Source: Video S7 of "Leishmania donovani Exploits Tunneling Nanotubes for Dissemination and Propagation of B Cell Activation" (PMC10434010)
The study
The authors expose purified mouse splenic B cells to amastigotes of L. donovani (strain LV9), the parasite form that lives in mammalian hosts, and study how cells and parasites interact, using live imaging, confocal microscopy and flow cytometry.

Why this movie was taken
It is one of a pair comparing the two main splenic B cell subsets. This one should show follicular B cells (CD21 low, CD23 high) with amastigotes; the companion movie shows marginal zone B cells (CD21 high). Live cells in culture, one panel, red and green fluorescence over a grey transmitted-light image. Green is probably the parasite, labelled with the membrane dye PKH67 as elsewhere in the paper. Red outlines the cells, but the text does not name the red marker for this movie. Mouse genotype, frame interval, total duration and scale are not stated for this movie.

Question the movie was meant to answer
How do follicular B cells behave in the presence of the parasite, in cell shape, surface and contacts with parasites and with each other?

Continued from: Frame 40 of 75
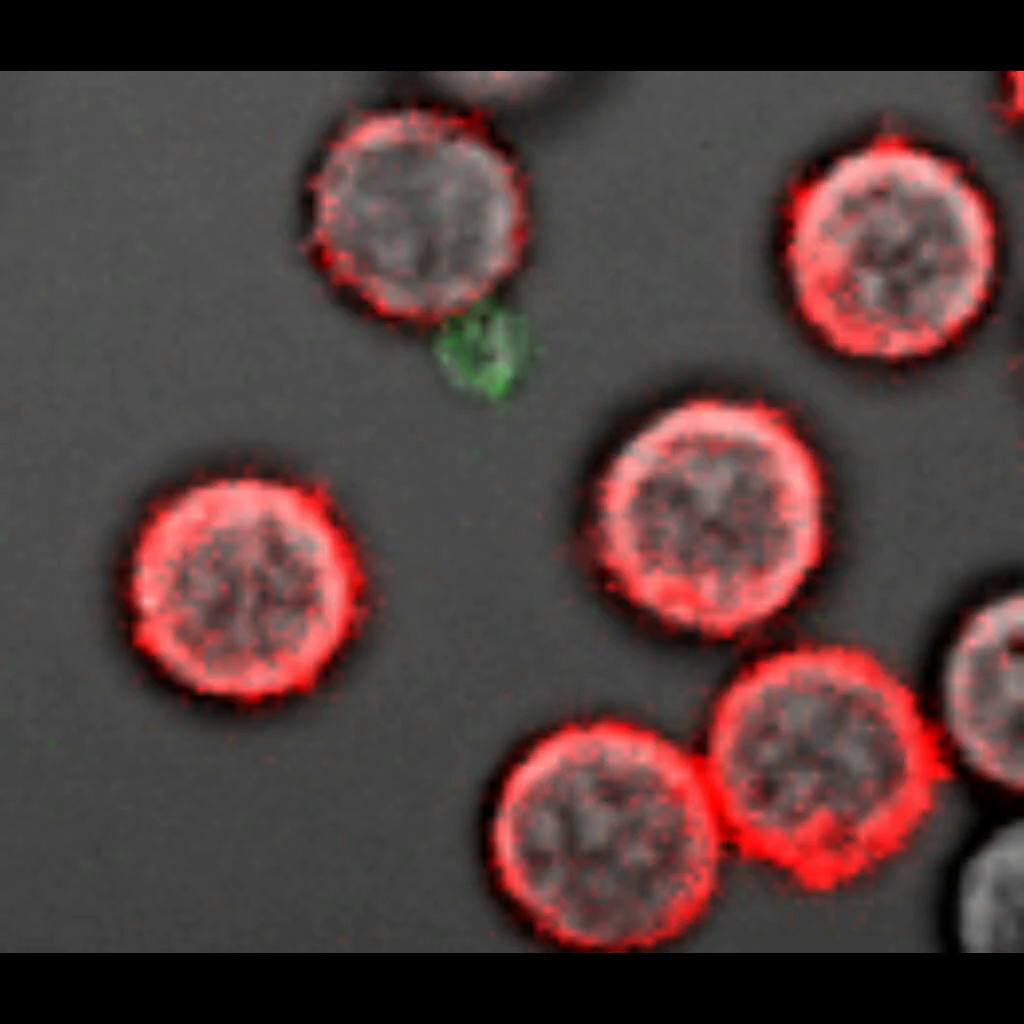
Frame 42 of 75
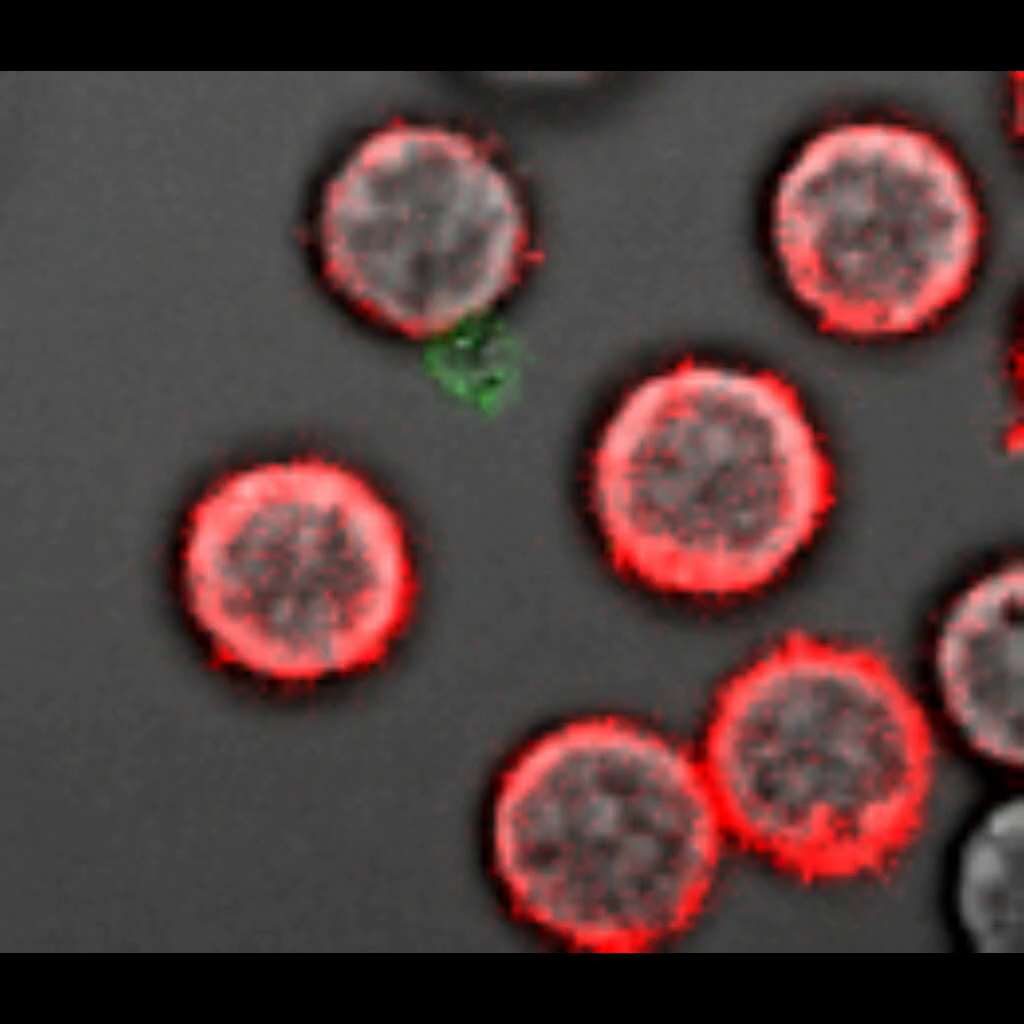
The follicular B cells let go of weak contacts while the amastigote stays bound. The cell above the joined pair moves away and its gap widens. Its marker thickens into a crescent on the trailing side, facing the pair, and a low bump grows on its flank. Membrane gathering at the rear would fit weak front-rear polarity, but the cell stays round with no leading edge, so tilt or rolling could also explain it.

In the pair, the B cell with the persistent patch withdraws the point aimed at its other neighbour. Its bulge rounds off, while a new small point rises on the side facing the departing cell. Activity therefore shifts around its surface, although the marker patch stays and the pair remains joined. The isolated B cell drifts back toward the group with its flank bump smoothed away.

The weakly labelled cell and amastigote shift slightly together, still edge to edge without a cup. The parasite's patchier signal is probably focus, not evidence of damage or uptake.

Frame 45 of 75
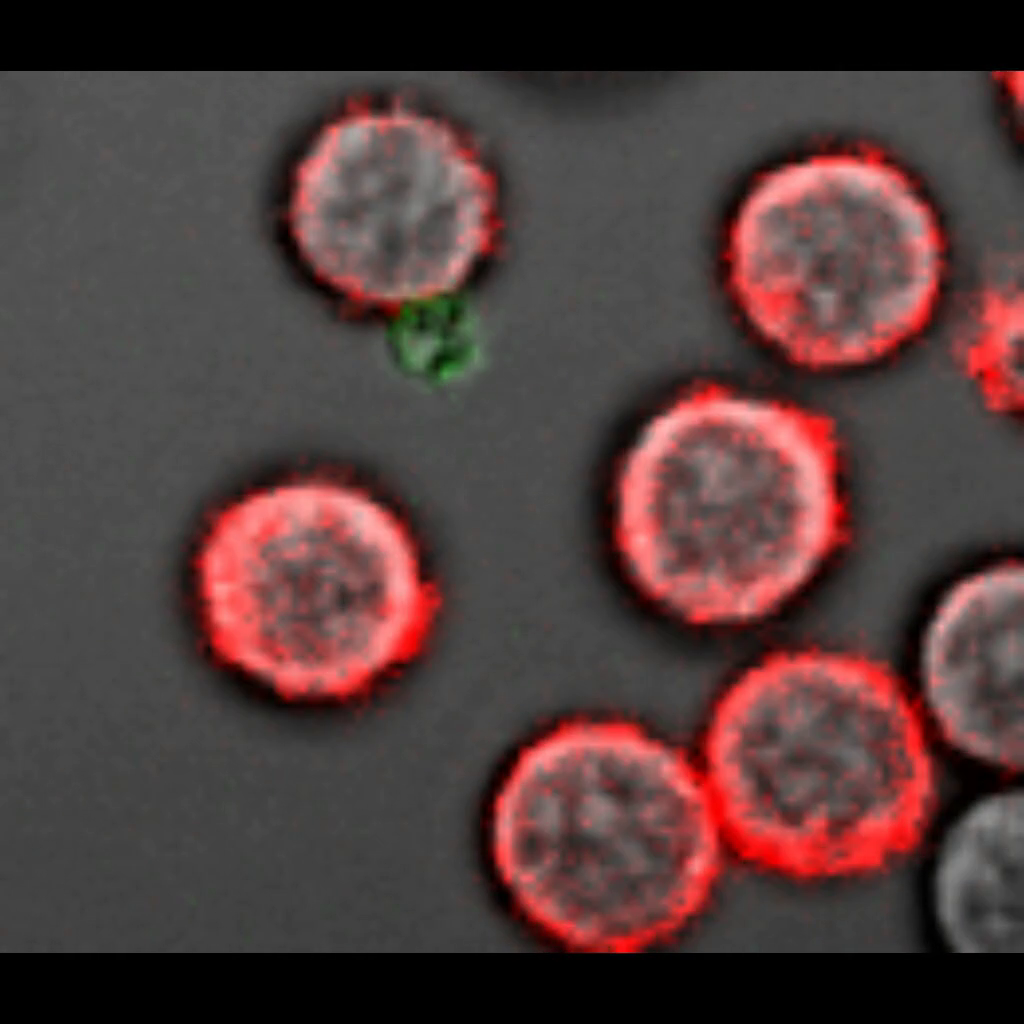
The follicular B cells continue to raise and lose small surface projections, while the amastigote is carried along by its host cell. The cell above the joined pair stops retreating and shifts back toward the pair. Its marker crescent is gone within one frame, which weakens my suggestion of front-rear polarity and fits tilt or rolling better. Its flank bump sharpens into a blunt corner. The isolated B cell also raises a new bump, on the side facing the group. Neither touches the parasite, so both fit spontaneous cortical ruffling.

In the pair, the small point sinks back, while a marker-rich bridge briefly reaches the next cell and then thins, another weak tether. A further B cell approaches the group and holds a compact marker patch inside its rim, perhaps folded membrane or an endosome.

The amastigote travels with the weakly labelled cell at nearly the same place on its rim, so rolling has paused. Its rounder, sharper outline supports focus as the cause of its earlier patchiness. There is still no cup or uptake.

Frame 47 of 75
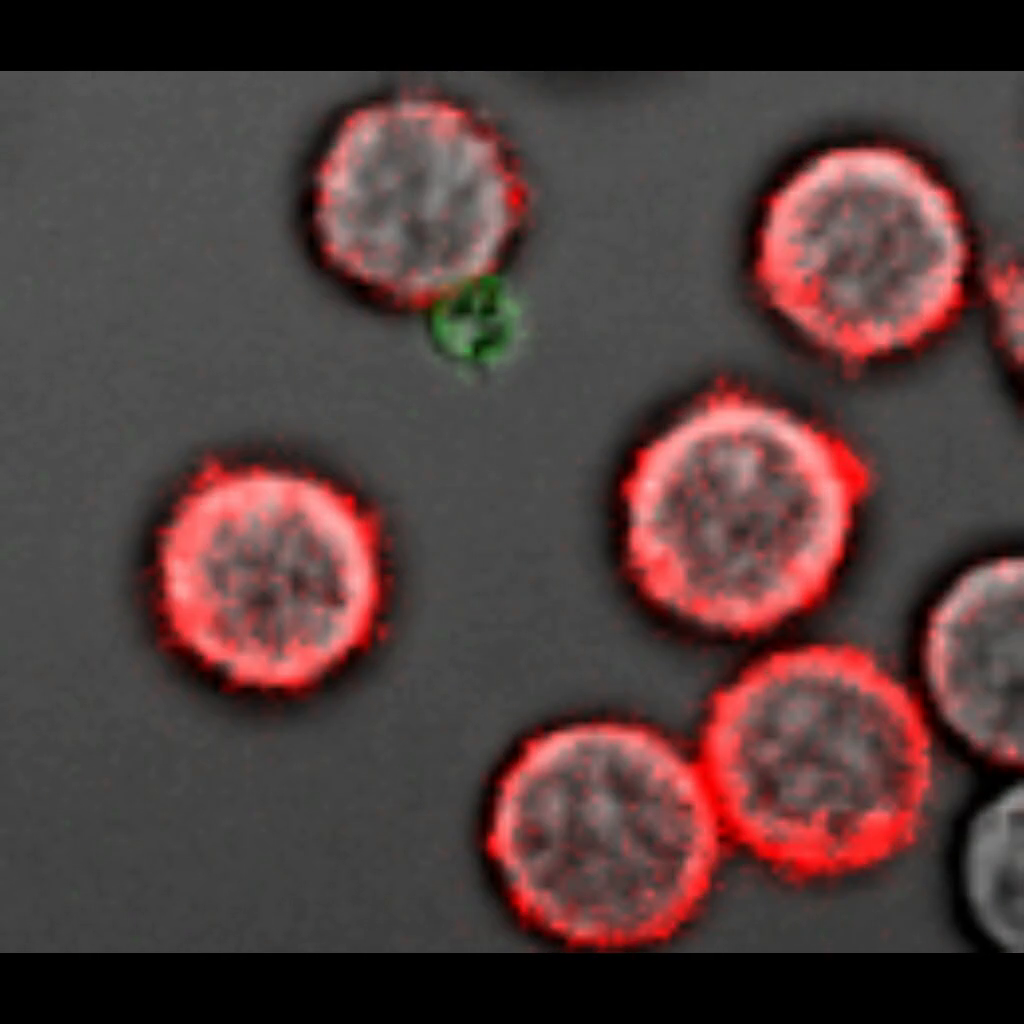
The follicular B cell above the joined pair builds up its surface projection instead of quickly losing it. The blunt corner on its flank narrows into a marker-rich point that is still present at the end, as the cell shifts slightly toward the pair without clearly rejoining it. The tip faces open medium, away from the amastigote, and the rest of the cell stays round. This is probably folded membrane pushed out by local actin assembly, not part of a polarised, crawling shape.

The isolated B cell does the reverse: its bump flattens within a frame and is gone as the cell drifts away from the group. The pair stays joined, with its marker patch in place and only a brief corner beside it.

The weakly labelled cell carries the amastigote along again, with a slight swing around its rim. A small marker-rich spot appears on its flank, away from the parasite contact, so it is not evidence of a cup. Adhesion holds without visible uptake.

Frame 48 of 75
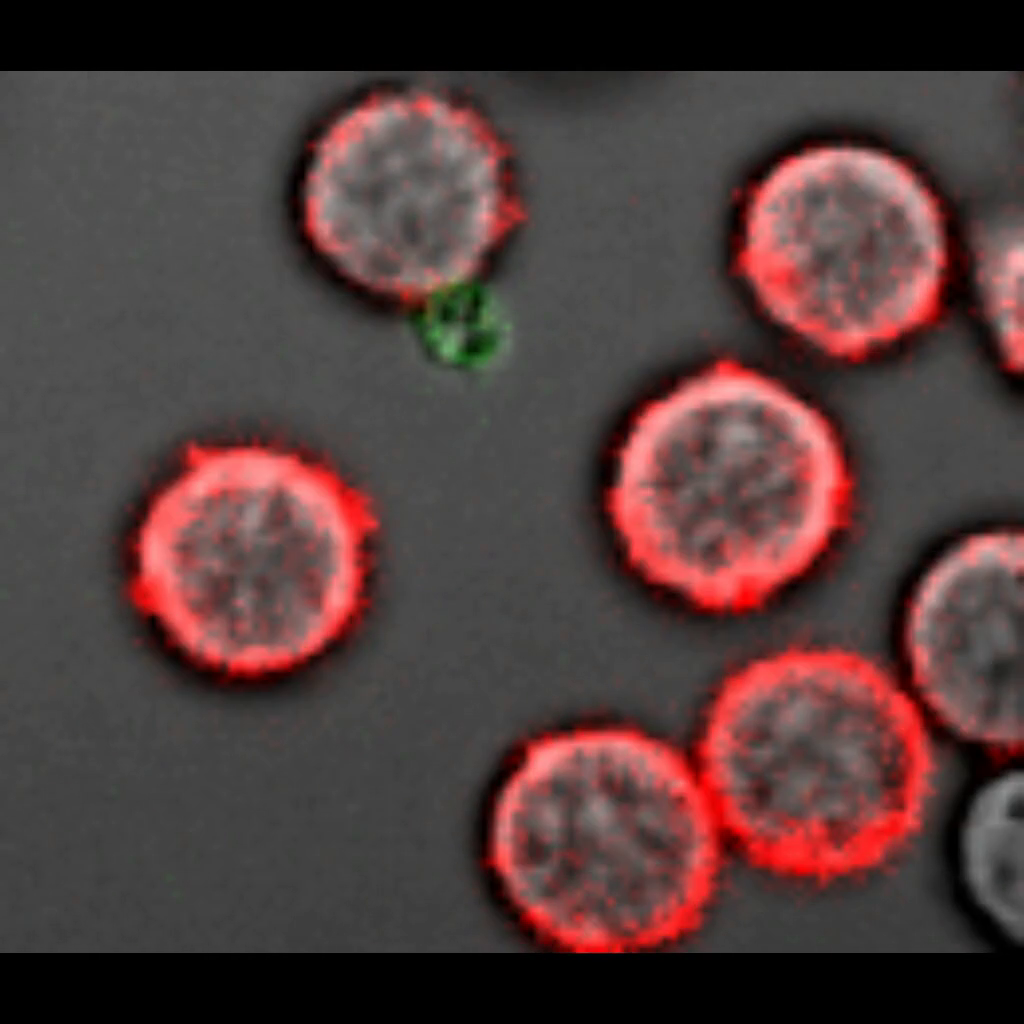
The follicular B cell above the joined pair loses its flank projection within one frame, leaving only a low, marker-rich thickening slightly farther around the rim. Rotation may have tilted it out of view, but retraction into the cortex fits the earlier ruffles. The isolated B cell has meanwhile raised several small points around its rim, with no common direction, so this still looks like spontaneous cortical activity.

Most of the separate B cells shift the same way, while the joined pair stays almost still. A weak local current may carry the loose cells, although one shared step could be chance, and the pair may be held by adhesion to the substrate as well as to each other.

The weakly labelled cell shifts with them and keeps its amastigote, which swings slightly toward its underside. The flank spot moves around the rim in the same direction, though farther, consistent with slight rolling. The parasite remains outside, uncupped.

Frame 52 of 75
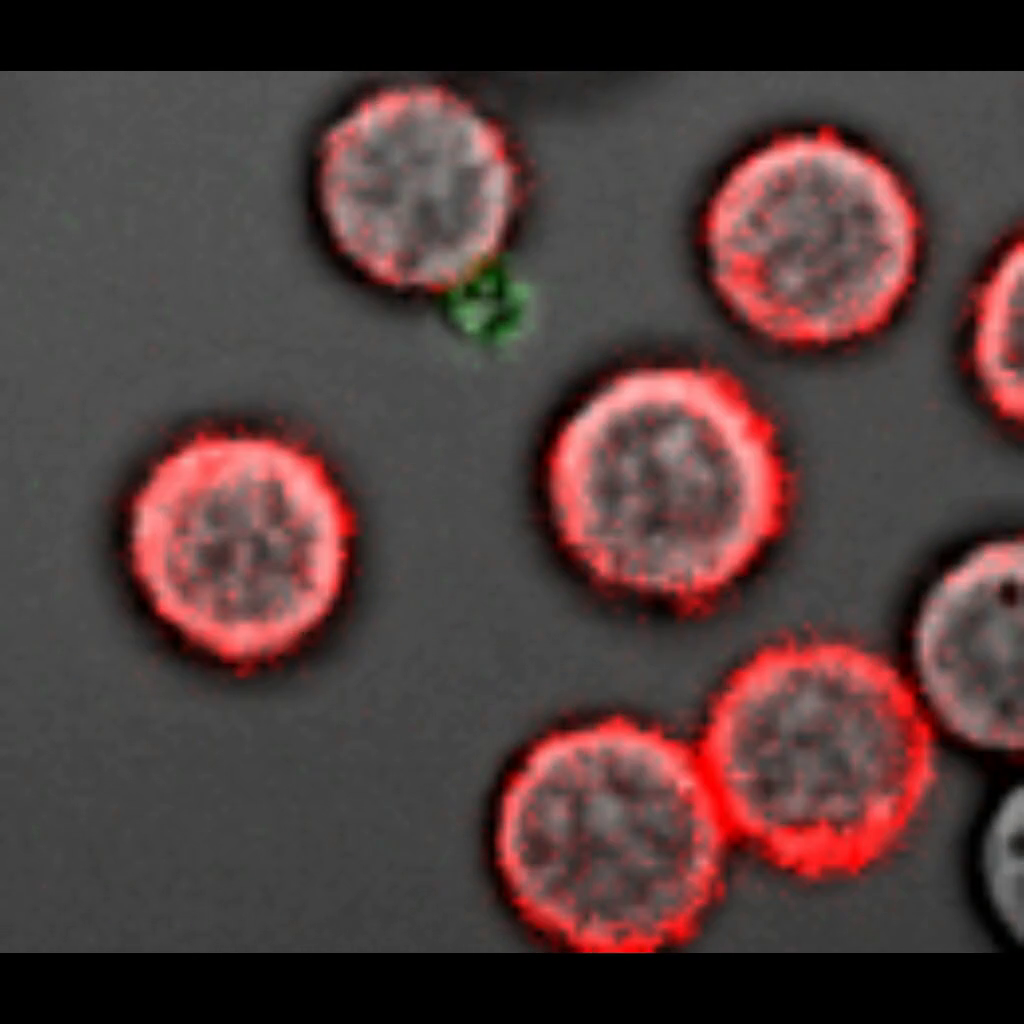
The follicular B cells make another fleeting contact while the amastigote stays attached. The B cell with the compact marker patch moves down until its edge meets, or nearly meets, the cell above the joined pair, then they separate by the next frame. No bridge remains and neither cell flattens, so adhesion is weak. The patch keeps nearly the same place inside the rim throughout, which argues against much in-plane rolling.

During this contact the cell above the pair also raises a blunt tip toward the pair, which is gone a frame later without reaching it. The cell then moves away sideways, and by the end low marker-rich bumps roughen its upper flank, facing away from the parasite. The isolated B cell loses its several small points within two frames and stays rounder. These changes fit brief cortical ruffling.

The loose cells now move in different directions, so the shared current I suggested was not sustained. The weakly labelled cell barely travels. Its parasite swings slightly back up the lower flank as the cell's interior turns the same way, so the cell is probably rolling back a little, and it remains uncupped. The pair stays joined.

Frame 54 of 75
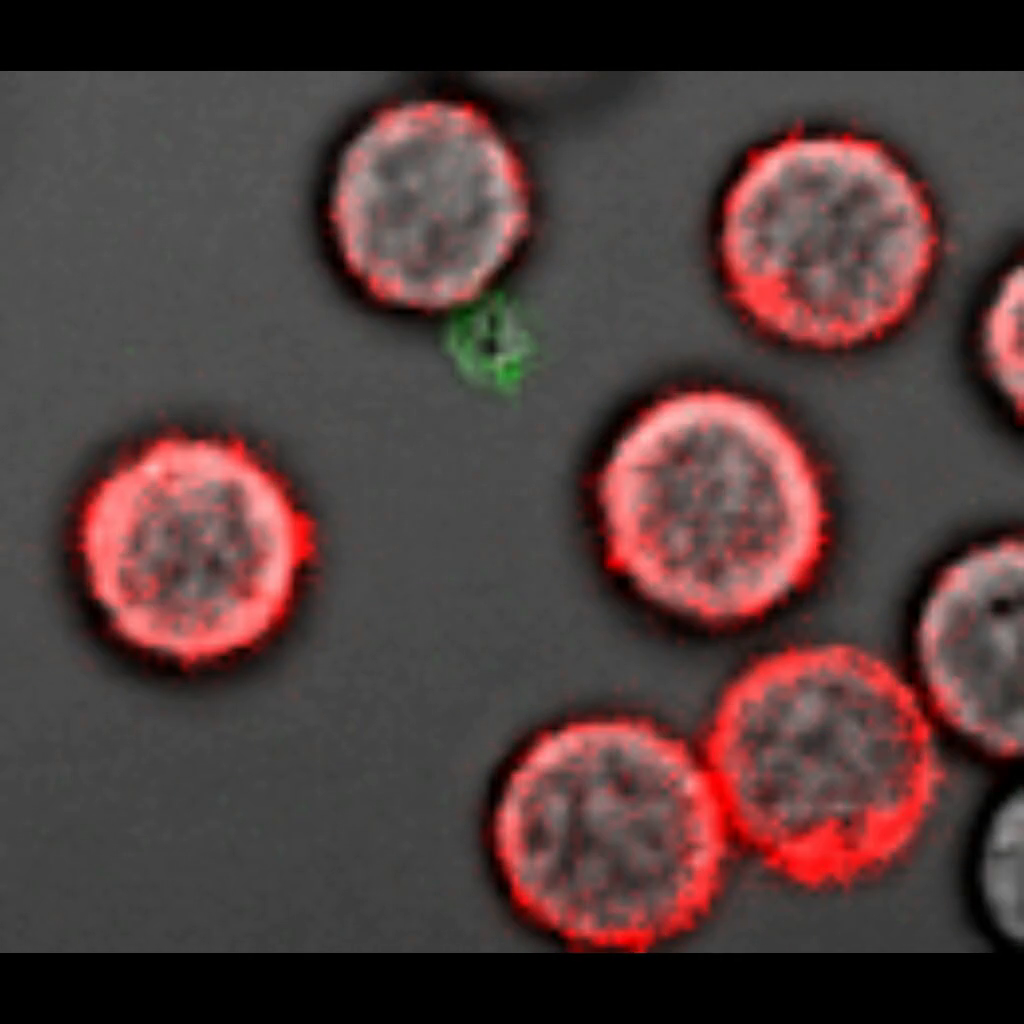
The amastigote's grip on the weakly labelled follicular B cell may be loosening slightly. As the two shift together, the parasite first swings toward the cell's underside. It then sits a little farther from the rim, and the overlap between parasite and B cell marker signals is nearly lost. A small adhesive patch or membrane tether could stretch this way, though the parasite's weaker, patchier signal means focus could also narrow the apparent contact. Detachment is not visible, and neither is a cup or uptake.

The other B cells keep remodelling away from the parasite. The cell above the joined pair smooths its rough upper flank and ends with a small point on the opposite side. The isolated cell drifts farther away, is nearly smooth midway, then raises several points, including a marker-rich knob facing the group. Appearance at different sites within a frame or two fits brief cortical ruffling, with rotation possible. The pair stays joined, while its upper neighbour's compact patch ends broader and stronger at the rim, favouring folded surface membrane over an endosome.

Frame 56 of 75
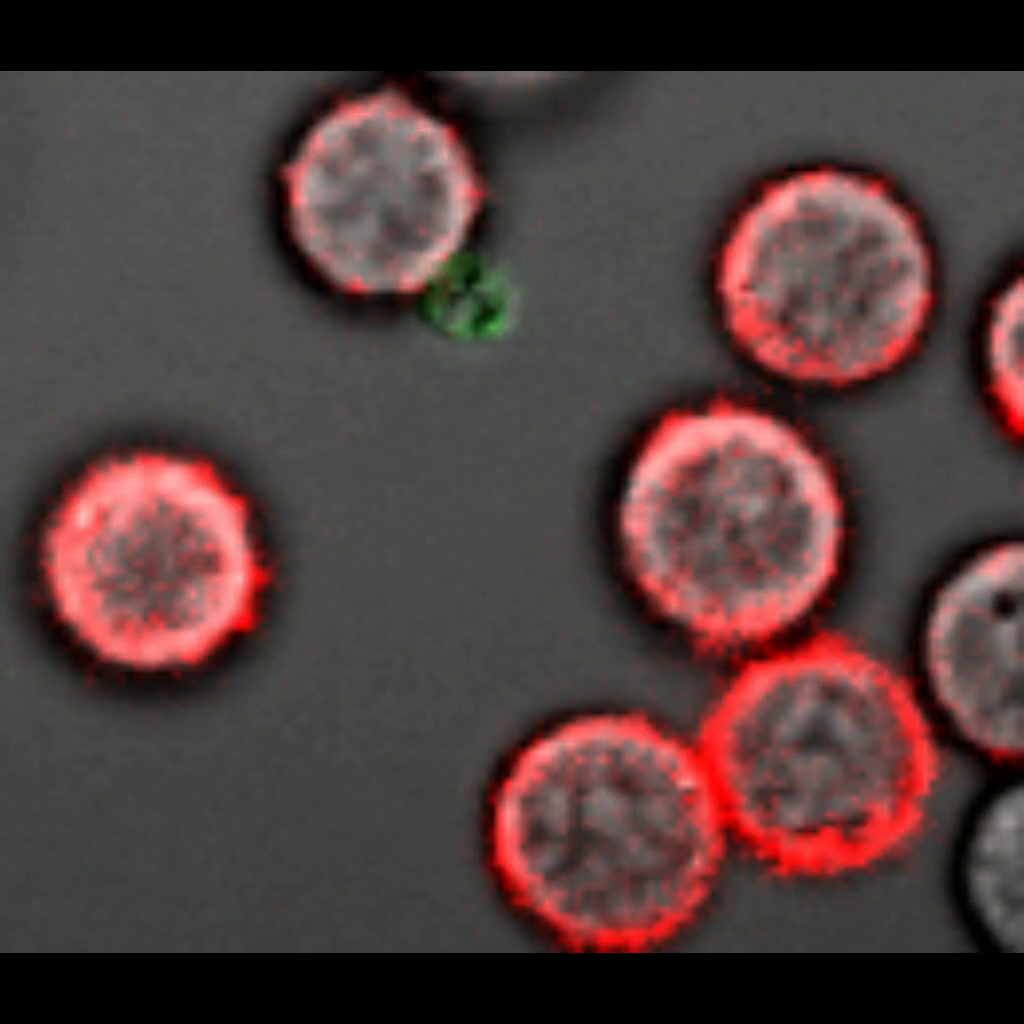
The amastigote keeps its hold on the weakly labelled follicular B cell, so the loosening I suggested last time was probably focus or a brief stretch. The parasite comes back closer to the rim within one frame, then swings about 20° up the lower flank as the two shift together. The host's interior turns the same way by a similar angle, so the cell is mostly rolling back with the parasite fixed to it. The host cell now raises small marker-rich points at several places around its rim. They are scattered, with no cup around the parasite, so they do not look like a directed response.

The cell above the joined pair moves down and re-forms a marker-rich contact with the pair's upper member, which raises a blunt corner toward it. In that pair cell, the bulge at the persistent patch flattens into a thinner band. The upper neighbour moves closer while its compact patch fades, through unfolding or rotation. The isolated cell keeps several points facing the group as it drifts away, so some projections outlast a frame or two.

